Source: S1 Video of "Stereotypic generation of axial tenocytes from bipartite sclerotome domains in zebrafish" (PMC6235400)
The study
The authors follow cells of the sclerotome, a compartment of the somite, in living zebrafish embryos, ask where tendon cells of the trunk come from, and test what Hedgehog signalling does in sclerotome development.

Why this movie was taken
It is the vehicle (DMSO) control for a companion movie with the Hedgehog inhibitor cyclopamine. A wild-type embryo was injected at the one-cell stage with mRNA for Kaede, a protein that a 405 nm laser switches from green to red. At 18 hpf (hours post fertilization) a small ventral region of one newly formed somite (17 or 18), containing the presumptive ventral sclerotome, was converted. Conversion can also label a small patch of skin and, weakly, deeper tissue. DMSO was added at 22 hpf and the anaesthetised embryo was imaged by confocal from 22 to 42 hpf. Single panel: converted Kaede in red, merged with bright field. 240 frames over 20 h, so about 5 min apart. Green arrows, added by the authors, follow one chosen cell lineage. Scale bar 50 µm.

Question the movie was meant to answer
What do the red-labelled cells do over these 20 hours without Hedgehog inhibition, and where are they at the end?

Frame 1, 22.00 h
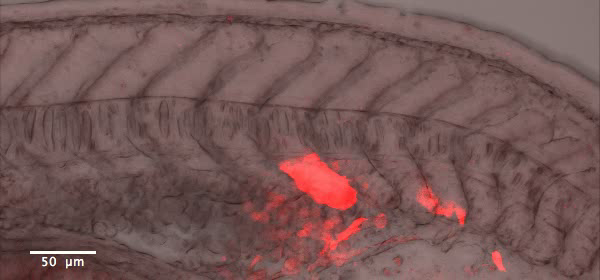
The trunk of this embryo is divided into somites flanking the notochord and neural tube, and each somite gives rise mostly to muscle. A small ventral compartment, the sclerotome, instead produces mesenchyme. In zebrafish generally, sclerotome cells leave the somite and migrate dorsally around the notochord and neural tube. The study asks whether some of them become the tendon cells that anchor muscle at the somite boundaries. The notochord and floor plate secrete Hedgehog, so the cells lie close to a source of the signal. DMSO leaves that pathway intact, giving the baseline against which cyclopamine is judged.

At 22 h the somites already form chevrons with sharp boundaries, and the notochord cells beside them are filling with vacuoles. Most converted Kaede sits in one compact, smooth-edged block in the ventral half of one somite, below the notochord, with no obvious labelled cells yet beside the neural tube. The cells therefore seem still cohesive, or too bright and crowded to resolve. Fainter cells beneath the block are probably deeper tissue caught by the laser, and the separate patch in a more posterior somite may be skin or another converted group. Because Kaede marks position rather than fate, where cells go and what shapes they take must identify them.

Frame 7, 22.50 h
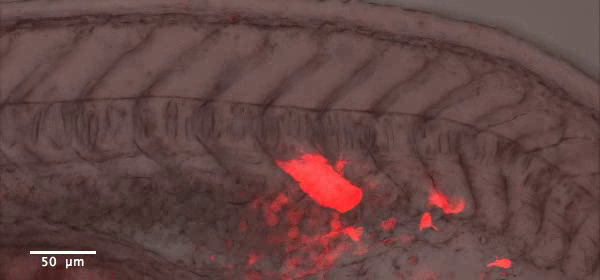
The main labelled group has not dispersed. Its cells stay packed in the ventral somite, with only small irregular projections and a slightly brighter spot at its dorsal edge. These may be the first sclerotome cells loosening toward the notochord, but they are too small to call migration.

The fast movement is elsewhere. Between about 22.3 and 22.5 h, part of the more posterior patch stretches ventrally, separates, and becomes a compact cell with fine pointed processes, some 15–20 µm away. An elongated cell beneath the block, and another farther ventrally near the tail, also remodel their outlines between frames. Such speed and shape-changing suggest actin-driven crawling, probably by early macrophages, though ventral mesenchyme is possible. At least this part of the posterior patch is therefore not static skin, as I had suggested.

The fainter, rounded cells below the block fit blood progenitors of the intermediate cell mass, though position alone cannot prove that.

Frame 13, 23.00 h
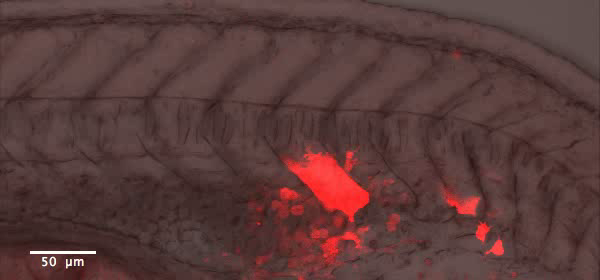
The sclerotome region is starting to roughen at its margins while its cells stay together. The dorsal edge of the labelled block now bears a fringe of short processes, and the small projection near its posterior side has lengthened toward the notochord. From about 22.8 h a pointed process also persists at the ventral end. These are probably cells extending protrusions before they leave, but no cell body has clearly separated. The block's straight-sided, angular outline may partly come from overlying labelled skin, which could hide movement beneath it.

The cell that left the posterior patch crawls tailward, covering roughly 30–35 µm in half an hour beyond the drift of the trunk. The cell near the tail moves dorsally; the two touch or overlap at 22.92 h and are distinct again at 23.00 h, the first now rounder and spiky. This changing shape and speed of about 1 µm/min still favour early macrophages. The spiky retraction might be a response to contact, but overlap in projection could look similar.

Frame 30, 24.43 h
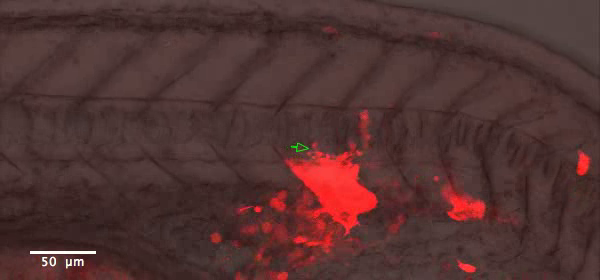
Sclerotome cells are now leaving the ventral somite and moving dorsally over the notochord. The projection at the posterior dorsal corner of the block, which I noted as a likely protrusion, grows steadily into a narrow, beaded column. Its tip nears the dorsal edge of the notochord, gaining about 30 µm in 1.4 h, and by 24.43 h only a thin link joins it to the block. The beads suggest cells migrating in single file, though one stretched cell is possible.

Along the rest of the dorsal edge, the fringe breaks into small bodies and processes. The cell followed by the authors' arrow, marked from about 23.9 h, rises only slightly. Departure therefore looks staggered, probably as cells loosen their contacts one after another.

This climb, roughly 0.4 µm/min, is slower and more directed than the crawling near the posterior patch. There a cell, probably the one that left earlier, rejoins the patch and emerges anteriorly by 23.67 h, a reversal typical of a wandering macrophage.

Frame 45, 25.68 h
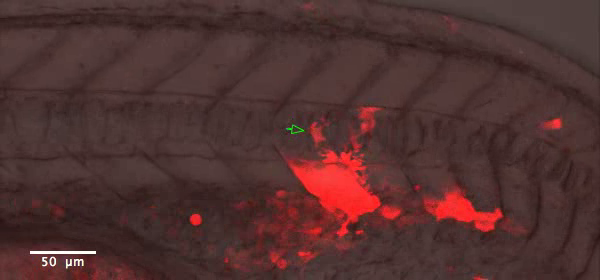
Sclerotome cells are now climbing over the notochord along two separate paths. The arrowed cell rises from the fringe, gaining most of its height by about 24.85 h, then slows and elongates. By 25.68 h it lies as a small, irregular body beside the mid-notochord, with a narrow gap below it.

In the posterior column, the leading cell reaches the notochord's dorsal edge by about 24.85 h and then spreads along it, probably because it meets the base of the neural tube. More labelled material rises behind it and closes most of the gap, supporting a file of cells rather than one stretched cell. The block's lengthening dorsal fringe suggests more cells are preparing to leave.

Ventrally, a process extends and branches, then shortens, so no ventral migration is established.

The rounded cells beneath the block scatter anteriorly, some by well over 100 µm, and fewer remain. This strengthens the blood-progenitor reading: circulation starts around this age, and flow probably carries them away.

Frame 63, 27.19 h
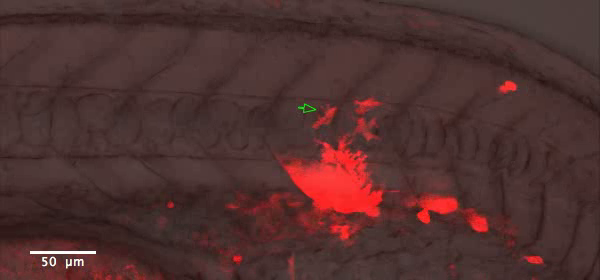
Sclerotome cells are now separating into individual migrating mesenchymal cells. By 26.44 h the posterior column resolves into two bodies, one spread along the notochord's dorsal edge and a branched cell below it, and its link to the block thins away. This strengthens the case for a file of cells, probably as their contacts loosen. The arrowed cell extends forked processes by 26.18 h, gains most of its height by 26.44 h, then slows as a slanted body just below that edge. It rises only about 10 µm, part of it trunk drift. More protrusions lengthen from the block's dorsal and posterior margins.

Ventrally, the swollen end of the process hangs from the block by a thin neck at 26.18 h, and two small bodies lie clear of it by 26.52 h. A few cells may therefore also leave ventrally, as caudal sclerotome does when it forms blood-niche stroma (PMC9977867), though motile cells were already there.

The posterior patch contains several motile cells: one heads tailward from about 26.2 h, another rounds up and parts ventrally near 27.0 h, then touches the patch again by 27.1 h. Nearer the tail, a labelled cell moves about 20–25 µm dorsally and anteriorly between 26.44 and 26.69 h, fast enough to suggest a macrophage.

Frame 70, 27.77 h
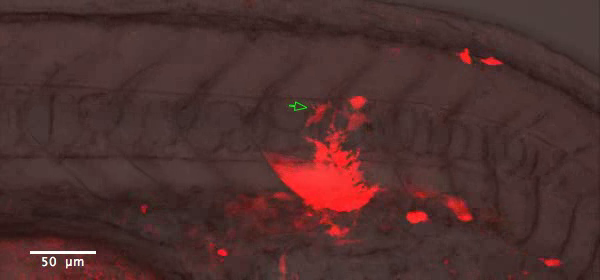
The first sclerotome cells pause near the dorsal notochord while others continue to push out behind them. The arrowed cell keeps its slanted, forked shape and gains almost no height beyond trunk drift. The leading cell of the posterior column stays spread until about 27.6 h, then draws in and is compact, bright and rounded by 27.77 h. It may be rounding for division or retracting before it turns; no daughters are visible yet. Thin processes from the block's dorsal fringe lengthen into the gap below these cells.

Faster cells behave like macrophages. In the posterior patch, the ventral cell stays in contact through a narrow neck until about 27.4 h and is free by 27.52 h. As it leaves, the patch fades, suggesting that much of it was this cell's body rather than skin. Far dorsally, a bilobed body crawls dorsally and anteriorly and resolves into two cells by 27.69 h, through either division or separation of neighbours.

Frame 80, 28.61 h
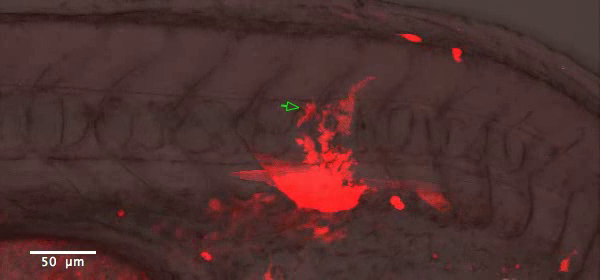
The leading sclerotome cell of the posterior column has probably divided on the notochord and sent one daughter onward. Its rounded body, brightest at 27.86 h, stretches dorsoventrally by 27.94 h. From 28.03 h a dimmer body lies directly beneath a compact upper one, with the formerly branched cell below both, making three bodies where there were two. The rounding was therefore probably mitotic. From about 28.2 h the upper body sends a thin process roughly 20 µm beyond the notochord, dorsally and tailward beside the neural tube, and by 28.61 h it begins to follow, while its probable sister stays at the notochord's dorsal edge. The process runs roughly parallel to the dorsal somite boundary, perhaps guided by its matrix, though that alone does not make it a tendon cell.

The arrowed cell merely drifts with the trunk, while the fringe below resolves into two stout outgrowths, probably the next migrating cells.

The motile cell from the posterior patch rounds into a sphere by 28.36 h and is a slightly notched oval by 28.61 h. Mitosis is possible, but it remains one body.

Straight streaks appear along the block at 28.61 h. Their sudden onset and extension past the somite boundary fit tissue movement during the scan better than labelled muscle fibres.

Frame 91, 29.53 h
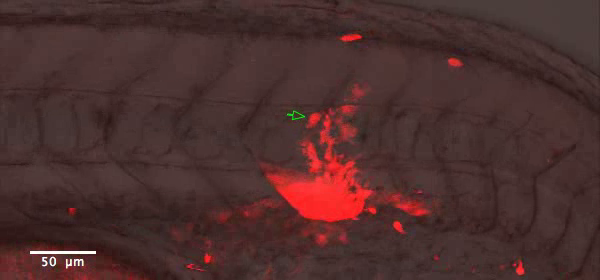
The sclerotome cells are spreading along the dorsal notochord and beginning to reach the neural tube. In the posterior column, the thin process draws in and thickens from 28.78 h, and by about 28.95 h a compact body sits at its end, dorsal to the notochord. A cell body has probably followed its protrusion. Two more bodies remain below, one on the notochord's dorsal edge and one beside the mid-notochord, as expected if the leading cell divided and only one daughter climbed on. Between this column and the arrowed cell, one outgrowth lengthens into a narrow chain approaching the dorsal notochord edge. The arrowed cell stays slanted and forked until 29.36 h, then is compact and rounded at 29.53 h, perhaps before division.

The motile cell from the posterior patch stays oval until about 29.1 h, then is drawn into two lobes at 29.20 h. By 29.36 h a fainter body lies toward the block while the brighter one moves ventrally, so division of this wandering cell is possible. The streaks over the block were mostly gone by 28.78 h, as expected of scan motion.

Dorsally, one of the two neighbouring cells crawls anteriorly by about 45 µm while the other lags, macrophage-like independence.

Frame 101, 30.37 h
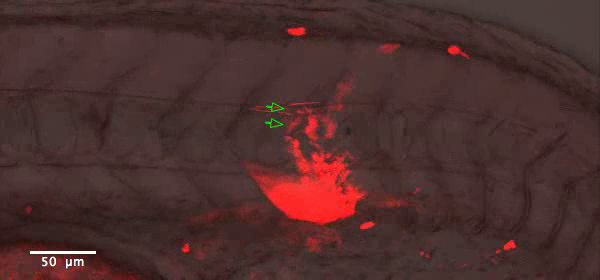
The arrowed sclerotome cell has divided, so the migrating group is growing by proliferation as well as by departures from the block. Its rounding at 29.53 h was probably mitotic: by 29.70 h two slimmer, fainter bodies occupy its place, and the authors now mark both. The daughters flatten and separate to about 12 µm, one at the dorsal notochord edge and one below, with little net climb.

In the neighbouring chain, the upper cell draws away from the block, leaving only a thin strand by 30.37 h. A more anterior outgrowth rounds up at 30.12 h, then elongates again without clear daughters. In the posterior column, one cell stays flat along the notochord edge and another stays beside the neural tube, though motion during the scan blurs the edge at 30.37 h. Below them, the mid-notochord cell stretches into a slender, curved shape.

Of the two bodies near the posterior patch, the smaller is gone from view by 29.78 h, so division there remains unproven. Along the dorsal margin, the anterior cell keeps crawling and a third appears between the two, consistent with wandering macrophages.

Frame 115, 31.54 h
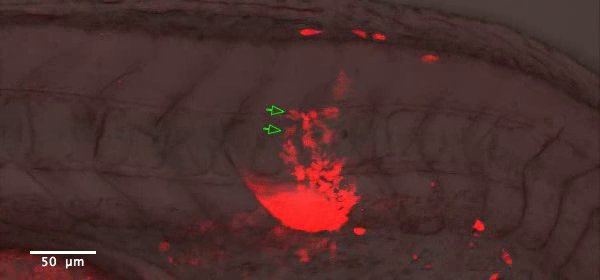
Sclerotome cells are filling in the route over the notochord, by division as well as by new departures. In the chain beside the arrowed daughters, the upper cell is compact and bright at 30.54 h and narrows at its middle by 30.62 h. By 30.95 h it is two thinly linked bodies, one reaching the dorsal notochord edge, so mitosis is likely. Its posterior neighbour rounds at 30.79 h, is two-lobed at 30.87 h, and by 31.21 h shows an upper and a lower body about 10 µm apart. It has probably divided too, though less clearly, because the upper body then thins into a strand.

The arrowed daughters hold their height: the upper flattens along the notochord edge, while the lower stays slanted and grows fainter. The posterior column's edge cell also stays flat there, with a separate cell standing clear beside the neural tube. The block's posterior dorsal margin opens into a mesh with widening gaps, as expected when cells lose contacts and become mesenchyme.

Along the dorsal margin, the middle wandering cell becomes two touching round bodies at 31.12 h, then two separate elongated ones, suggesting division of a macrophage-like cell.

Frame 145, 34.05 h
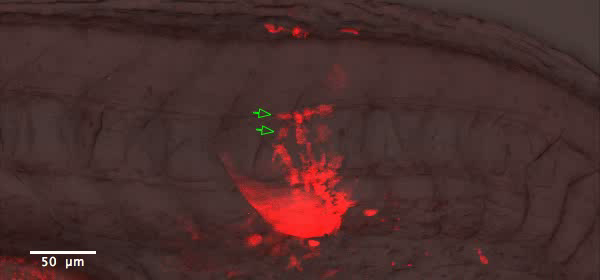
The sclerotome cells have shifted from climbing to holding station around the notochord. The arrowed daughters keep their height for these 2.5 h: the upper stays flat in a row with its neighbours along the dorsal notochord edge, while the lower remains small and faint. A posterior neighbour at mid-notochord and the cell beside the neural tube become more diffuse without advancing, probably because they lie deeper or have diluted their Kaede. Below, a cell at the foot of the anterior file rounds up brightly at 31.71 h and lengthens dorsally by 31.87 h, possibly after mitosis, though daughters are not resolved. The meshed margin sends slender processes dorsally by 34.05 h, so outgrowth from the block continues slowly.

The block's anterior corner extends as a streaked, tapering sheet along the somite boundary, about 15–20 µm beyond drift. Elongating muscle, stretching skin or cells advancing along the boundary matrix could each produce this.

A compact cell near the tail travels roughly 70 µm anteriorly, slowing after about 32.4 h, and another crawls beneath the block. Both resemble macrophages. Dorsally, the most posterior wandering cell is no longer visible by about 32.3 h.

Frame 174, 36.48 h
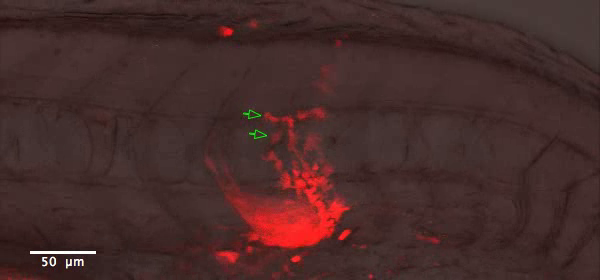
Sclerotome cells around the axis keep proliferating even though their climb has largely stalled. The diffuse cell beside the neural tube rounds into a compact, brighter body at 35.64 h; by 35.72 h two bodies lie one above the other in its place, and both persist, fainter, at 36.48 h. This sequence strongly suggests mitosis, and shows that its earlier diffuseness did not mean the cell was being lost. In the mesh near the block, another cell is round and bright at about 35.1 h and elongated by 35.22 h, perhaps also after division.

The arrowed daughters stay near their positions, the upper stretched along the dorsal notochord edge and the lower becoming harder to see, probably from Kaede dilution or depth. Below them, the meshed margin resolves into more distinct small bodies with gaps, consistent with mesenchyme loosening, but no new cell clearly reaches the notochord top.

Along the anterior somite boundary, the sheet's tip keeps rising, by about 10 µm beyond drift, and frays into two slender strands reaching mid-notochord by 36.0 h. This is active extension, by cells or their processes, rather than trunk drift.

The macrophage-like cells remain far more mobile: along the dorsal margin two touch from about 34.4 h, part by 35.2 h and move anteriorly by roughly 30 µm beyond drift.

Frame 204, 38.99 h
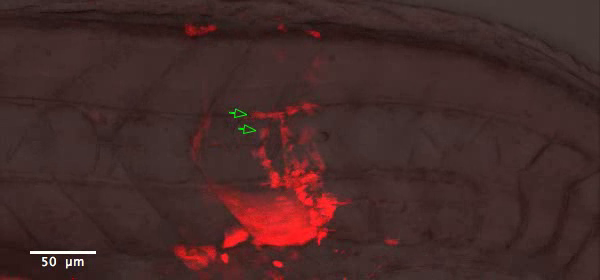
Labelled cells now line the somite's anterior boundary, as well as the route over the notochord. The strands there keep climbing: a body lies near mid-notochord at 37.3 h, the labelled strand reaches the dorsal notochord edge by about 38.0 h, and by 38.99 h it follows the boundary slightly above that edge, thinly tethered to the block below. A muscle fibre would not be expected to part and climb this way. Migrating cells on the boundary matrix fit better, possibly future tendon cells or fibroblasts of the intersegmental vessel, which also come from sclerotome (PMC7644104), though shape and position cannot exclude other mesenchyme.

Over the notochord, a beaded file from the mesh approaches the lower arrowed daughter. The upper daughter flattens further into an almost continuous row with its neighbours. In the mesh a cell is compact and bright from 38.23 to 38.57 h, then breaks into smaller bodies, perhaps a division. The mesenchyme is otherwise settling into an elongated network.

Broad, flat patches brighten ventral to the block from about 37.0 h, and another covers its anterior dorsal corner only from 38.15 to 38.8 h. Their abrupt onset, and the corner patch's loss, fit superficial cells, probably skin, shifting through the imaged depth better than migration.

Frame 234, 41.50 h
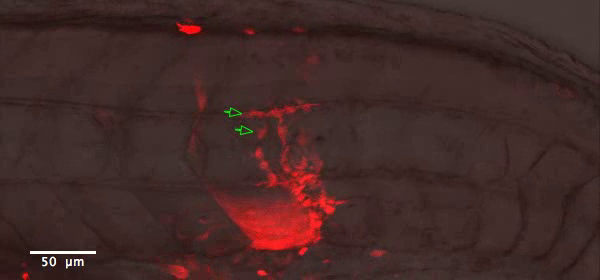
The sclerotome-derived cells now refine a network around the axis rather than migrating far. The upper arrowed daughter stays in a thin row along the dorsal notochord edge, and the lower remains small beside the notochord, still separated from the beaded file below. Behind them, fine processes outline rounded gaps over the notochord, as expected of mesenchyme in contact with a stiff surface.

The anterior boundary strand is the exception. It extends farther beside the neural tube by about 39.7 h, and its upper body climbs from the dorsal notochord edge to roughly 10 µm above it by 41.0 h; at 41.50 h two slender bodies lie end to end. This position and shape fit prospective tendon cells, but also fibroblasts on the intersegmental vessel, and no marker decides.

The block stays put, and its fine lengthwise striations suggest that much of it is now ventral muscle.

The flat patches ventral to the block, and a broad one anterior to it at 41.0–41.2 h, brighten and then fade nearly together by 41.50 h. Such joint changes fit superficial cells, perhaps skin, drifting through the imaged depth, rather than cells leaving the sclerotome.

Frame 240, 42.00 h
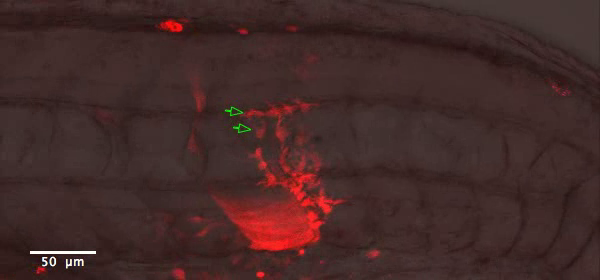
Over the last half hour the sclerotome-derived network holds its form, so by 42 h the labelled cells have largely settled. The upper arrowed daughter still lies in the row along the dorsal notochord edge. The lower stays just beneath it, now resolved as a faint curved body around a darker centre, and a gap still separates it from the beaded file below. The two slender bodies on the anterior somite boundary also persist.

Without Hedgehog inhibition, then, cells left the ventral somite in a staggered sequence, climbed, divided and spread around the notochord, with a few beside the neural tube. The striated block they left is probably ventral muscle. Small bodies lining its posterior margin sit where tendon progenitors could lie, but position alone cannot establish fate.

The brightest cell on the dorsal margin still creeps anteriorly by about 10–15 µm while changing outline, which fits a macrophage; its two smaller neighbours shift only about 5 µm.

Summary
The sclerotome supplies migratory mesenchyme from the ventral somite while neighbouring cells of the somite form muscle. At 22 h the Kaede-labelled cells are a compact ventral group. Protrusions appear by 23 h, and by 24.4 h a file of cells is climbing over the notochord at roughly 0.4 µm/min. The arrowed cell follows, nears the dorsal notochord edge by 26.4 h, then stalls. Departures are staggered, probably as cells loosen their contacts one by one. The leading cell probably divides on the notochord at about 27.9 h, and one daughter goes on to lie beside the neural tube by about 29 h. The arrowed cell rounds at 29.53 h and is two cells by 29.70 h; other probable divisions follow at about 30.9 and 35.7 h. From about 31.5 h the network mostly fills in and elongates. A strand climbs the anterior somite boundary from about 34 h and reaches the dorsal notochord by 38 h. By 42 h a thin, largely connected network surrounds a stationary, striated block, probably muscle. Faster, wandering cells elsewhere are probably macrophages.

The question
Without Hedgehog inhibition, labelled cells leave the ventral somite dorsally, divide and spread over the notochord. At 42 h many line its side and dorsal edge, and a few lie beside the neural tube or along the anterior boundary. The arrowed lineage ends as two daughters, one in the row along the dorsal edge and one just beneath. Much label stays ventral, probably in muscle. Two small bodies below the block at 26.5 h leave a minor ventral departure possible.

The movie answers clearly for migration and position (25.68, 29.53, 34.05 and 42.00 h), but only partly for fate. Cells at the boundaries could be tendon progenitors, yet no marker shows it. Depth is uncertain in this flat view. Hedgehog's role requires the cyclopamine movie, where the ventral block and bright cells on the dorsal margin remain but the network over the notochord is nearly absent.

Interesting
1. Climbing cells stall at the dorsal notochord edge, where a row forms by 34 h. The neural tube base or matrix there may act as a stop, or the cells may have reached their attractant: Pdgfab from the medial somite attracts zebrafish sclerotome cells (PMC12425304). The stall is clear, its cause unknown. Imaging labelled laminin or fibronectin, and moving the Pdgfab source, would test this.

2. Division does not simply end the climb. The leading cell probably divides at the dorsal edge, after which one daughter climbs on and the other stays; the arrowed cell divides there and both daughters stay. A chain cell probably divides at mid-notochord too. Proliferation may therefore populate the route while freeing some cells to advance. I am confident of the arrowed division, fairly confident of the others, and unsure of any link with arrest. Nuclear and cell-cycle reporters, plus blocking division, would test it.

3. A strand advances along the anterior boundary between about 34 and 41 h, apart from and later than the main stream. This could be a second wave using boundary matrix, possibly making tendon cells or the perivascular fibroblasts that sclerotome also supplies (PMC7644104). Confidence is low to moderate, because other mesenchyme could look similar. Single-cell conversion in a sclerotome reporter with a vessel marker, followed by staining for *scxa* or *tnmd*, would decide.

